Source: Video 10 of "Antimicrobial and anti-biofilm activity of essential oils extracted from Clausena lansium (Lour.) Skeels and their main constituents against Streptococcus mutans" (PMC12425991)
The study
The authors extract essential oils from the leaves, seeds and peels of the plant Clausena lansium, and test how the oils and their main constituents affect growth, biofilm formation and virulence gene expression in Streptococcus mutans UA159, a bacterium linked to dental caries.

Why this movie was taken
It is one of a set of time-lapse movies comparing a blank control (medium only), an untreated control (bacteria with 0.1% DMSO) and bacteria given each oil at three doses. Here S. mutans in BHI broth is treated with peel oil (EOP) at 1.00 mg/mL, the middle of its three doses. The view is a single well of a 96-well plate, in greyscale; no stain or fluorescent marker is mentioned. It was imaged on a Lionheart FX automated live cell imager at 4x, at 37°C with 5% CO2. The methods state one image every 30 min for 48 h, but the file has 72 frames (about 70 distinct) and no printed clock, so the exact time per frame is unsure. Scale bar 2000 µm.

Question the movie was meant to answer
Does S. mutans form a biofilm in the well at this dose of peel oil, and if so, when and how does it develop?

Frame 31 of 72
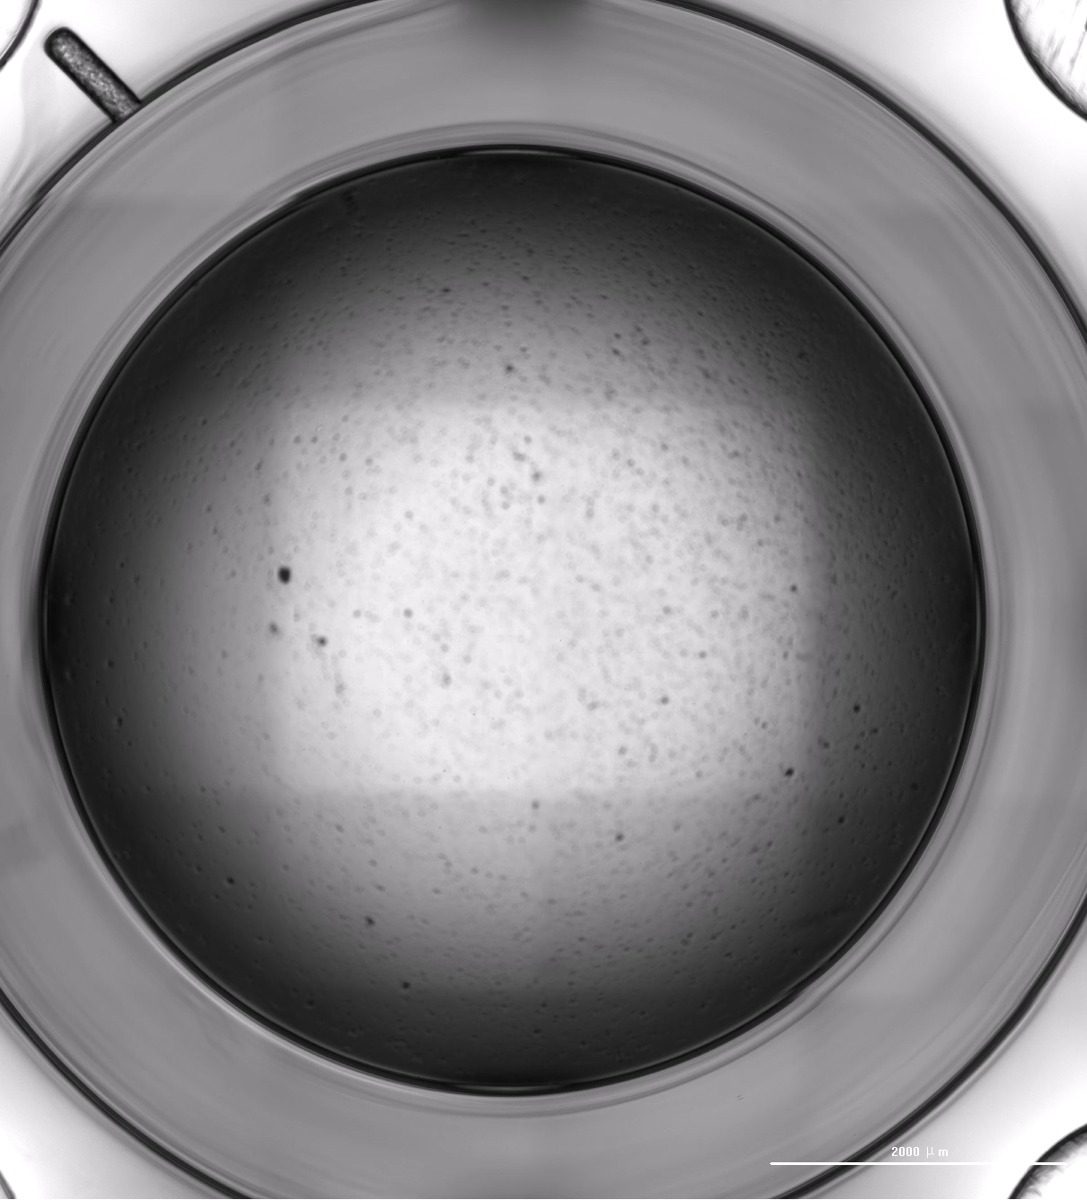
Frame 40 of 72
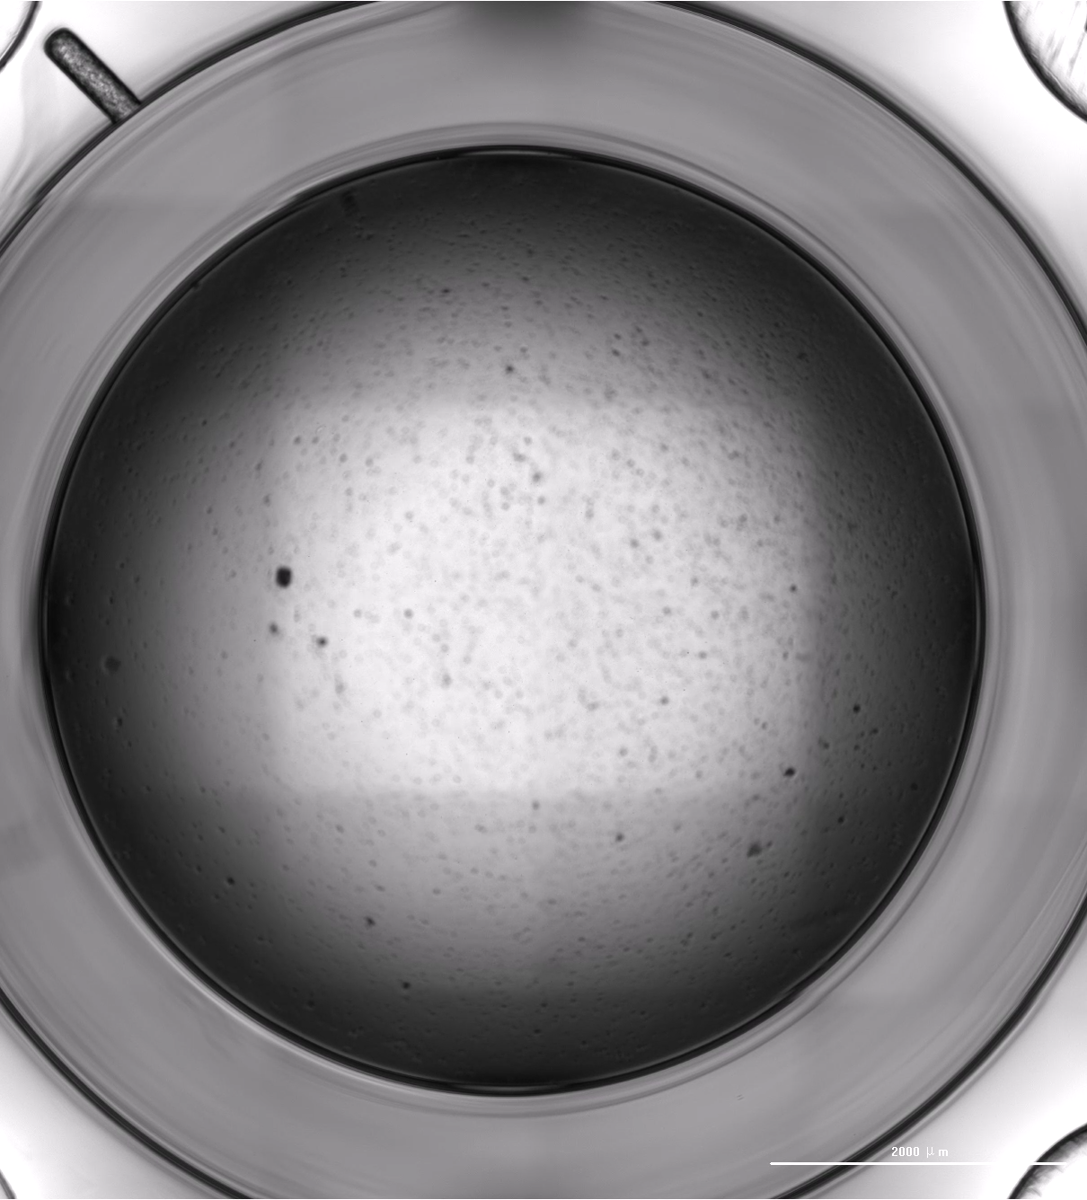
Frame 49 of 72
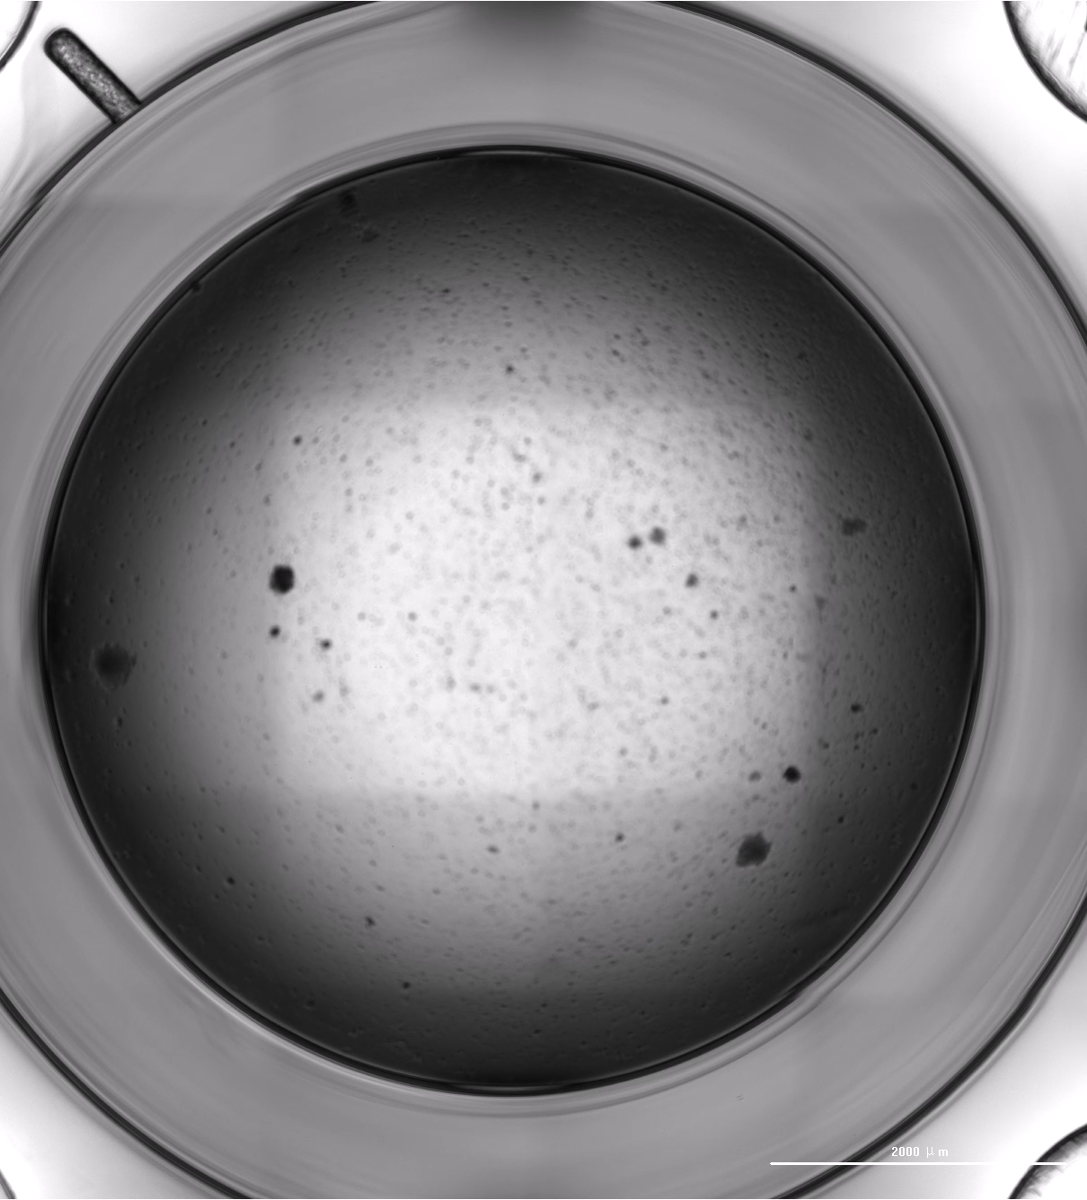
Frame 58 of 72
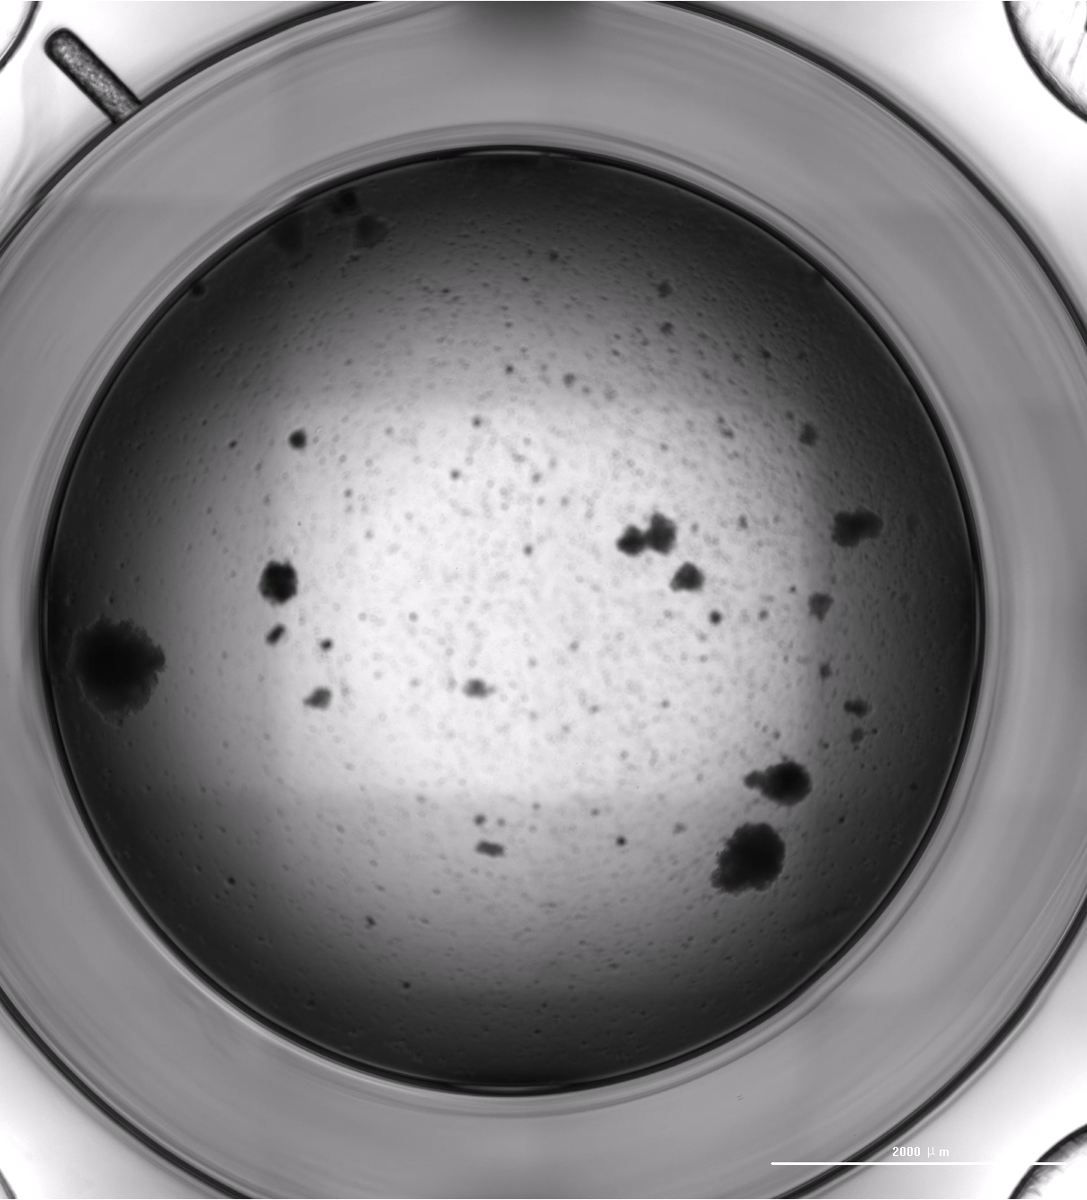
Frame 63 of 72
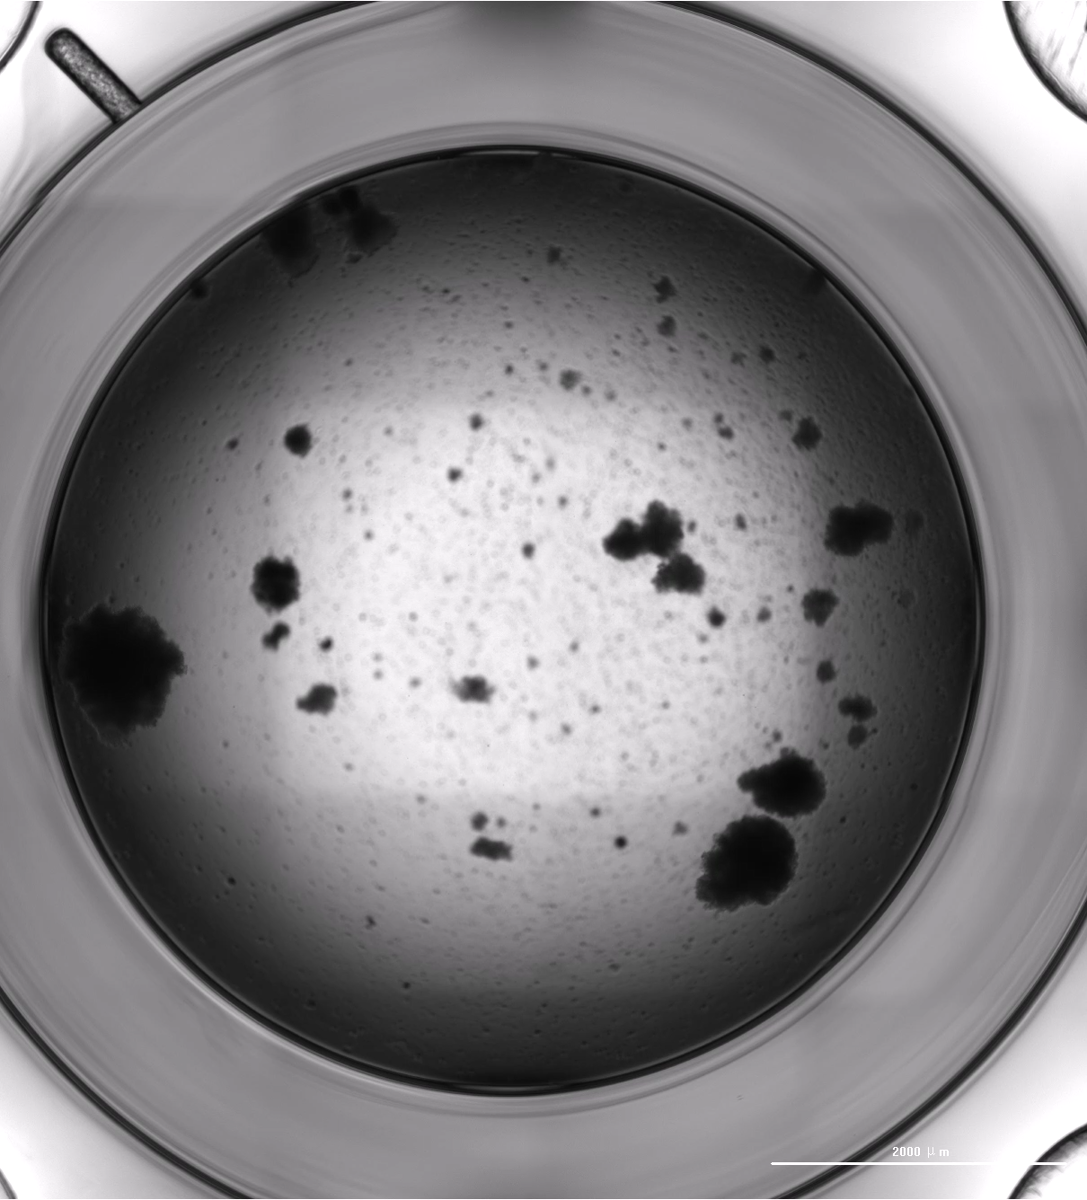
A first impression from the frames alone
Growth stays almost entirely in aggregates while the broth remains clear. Seen: clumps grow to hundreds of micrometres, yet the floor between them stays as bright as before, while the untreated well clouds by frames 5-7 (earlier notes). Established: S. mutans is non-motile and forms chains, but in plain broth it also grows dispersed. Inference: the oil near its inhibitory dose may favour chaining or cohesion, or cells inside clumps may be shielded while released single cells are still inhibited. The second idea would make aggregation a refuge rather than only a growth form.

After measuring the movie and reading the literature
Oil-treated bacteria grow as clumps in clear broth
In one filmed well with peel oil at the dose said to stop growth, tooth-decay bacteria came back late as about 80 dark clumps, up to roughly 0.9 mm wide, while the liquid between them showed no visible clouding; why they stay clumped was not tested.

Streptococcus mutans cannot swim and usually clouds plain broth evenly. The untreated well does so by frames 4-7 and is nearly black by frame 20. In the one filmed well with peel oil at its nominal inhibitory dose, the first third brings little but a faint floor speckle, which the blank and double-dose wells lack. Dark clumps then appear at staggered times and swell in place, from 12 objects at frame 31 to 81 at frame 72, the largest about 0.86 mm wide.

The first reader's observation holds. Floor far from clumps stays within 0.2-2.1% above its early brightness from frame 22 on, while the same approach sees clouding in the untreated and half-dose wells. Three facts limit it. The double-dose well brightens by itself, so dispersed growth of about 6% of the untreated signal could be hidden. The speckle strengthens and changes late. The field dims by 0.5% in the last ten frames. 'No visible clouding' is seen; 'no free cells' is not.

Of six wells viewed, four grow, and two of those four show clumps in clear broth: this one and seed oil at its own inhibitory dose. At half the peel-oil dose clumps share the well with a carpet and grey broth; later a large clump shrinks inside a grey halo.

The cause is untested. No movie here counts live cells, measures chains or re-exposes dispersed clumps. The plainest account is that few settled founders escape late and their daughters stay joined. Sixteen of 49 late clumps began at sites among the darkest tenth nearby, against 4.9 expected, though 33 did not. Clumps widen roughly linearly (25 of 27) and slow at the end.

The oil may add cohesion: S. mutans mutants lacking mecA or PBP1a also clump and leave BHI clear, and the paper reports less brpA, an envelope-related gene. That is an analogy. The refuge idea fits the picture but cannot be told from cohesion, and the half-dose well gives it no support. A contaminant is unlikely but was not excluded by identification.

Figure 2 displays the clumps at 48 h; the text reports only delay and dose dependence. Clumped growth in clear broth is known from mutants, and aggregation under low drug doses is known in other bacteria. I found no printed report for an essential oil on S. mutans. The practical value is modest: a mostly clear well is not necessarily an inhibited one.

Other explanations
1. Aggregates as a refuge (cells inside shielded, shed singles still inhibited). For: broth stays clear beside growing clumps; darker specks are favoured (16 of 49). Against: plain cohesion predicts the same; in the half-MIC well the dark core of the largest clump shrinks from 3789 px (frame 40) to 1105 px (frame 71) within a grey halo while the field darkens (137 to 109), so there clumps loosen and the broth is not kept clear; no viability data. About 0.12.
2. Rare less-susceptible variants. For: few, staggered foci. Against: they should cloud the broth unless cohesive; survivors not retested. About 0.10.
3. Oil precipitate or droplets. For: oil in water. Against: no clumps at twice the dose (0 in EOP-MBC, one well); clumps enlarge in place. About 0.03.
4. Contaminant such as a yeast or mould. For: compact lobed masses, late onset, no identification; linear radius growth would also fit a mould. Against: clumps in wells of more than one oil, in dose order for peel oil; none in the blank (only one clean control well filmed). About 0.07.
5. Hidden planktonic growth. For: limit (a) and late dimming (b) above; a small or out-of-focus population is possible. Against: the same measure sees clouding in two wells. About 0.05 for a substantial hidden population.

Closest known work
Nearest opened: PMC6141683. S. mutans mecA mutant in BHI forms spherical masses that settle and leave clear broth, while UA159 grows as a homogeneous suspension. Same: species, medium, picture, lower GtfB/GtfC. Different: mutation, no oil.
PMC4399832 (opened): PBP1a mutant tends to aggregate at the bottom leaving clear broth (data not shown). Different: mutation, no drug.
PMC7746683 (opened): review; sub-MIC antibiotics can promote aggregation, and it asks whether aggregates have their own MIC. Different: no S. mutans essential-oil case in passages read.
PMC9692682 (opened): enterococcal clumping linked to sub-MIC ampicillin through pheromone supernatants.
PMC9942419 (opened): oregano oil on S. mutans; no clumped growth in passages found.
Abstracts only: PMC12843791 (aggregates raise tolerance 2-4 fold in Acinetobacter) and PMC6605025 (autoaggregation review). PMC3318800 on BrpA could not be opened.
Left as new: only that wild-type UA159 under an essential oil at its nominal MIC shows this picture live, in one filmed well per oil.

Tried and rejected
Auto-exposure, saturation and drift as causes of constant brightness: not enough, but drift limits sensitivity. Dark-pixel area in the blank is false (dim-rim drift) and was not used. My earlier statement that early clump growth is near-exponential was untested; when tested, linear radius growth fitted better in 25 of 27, so it is withdrawn. My earlier statement that fastest doubling is 1.9-2.0 frames was wrong; one clump reads 1.4. 'No halo' is narrowed to 'no clear halo' in this well. A first speckle script failed on frame size and was rerun. Searches for essential oil plus clumped S. mutans growth found no direct report.

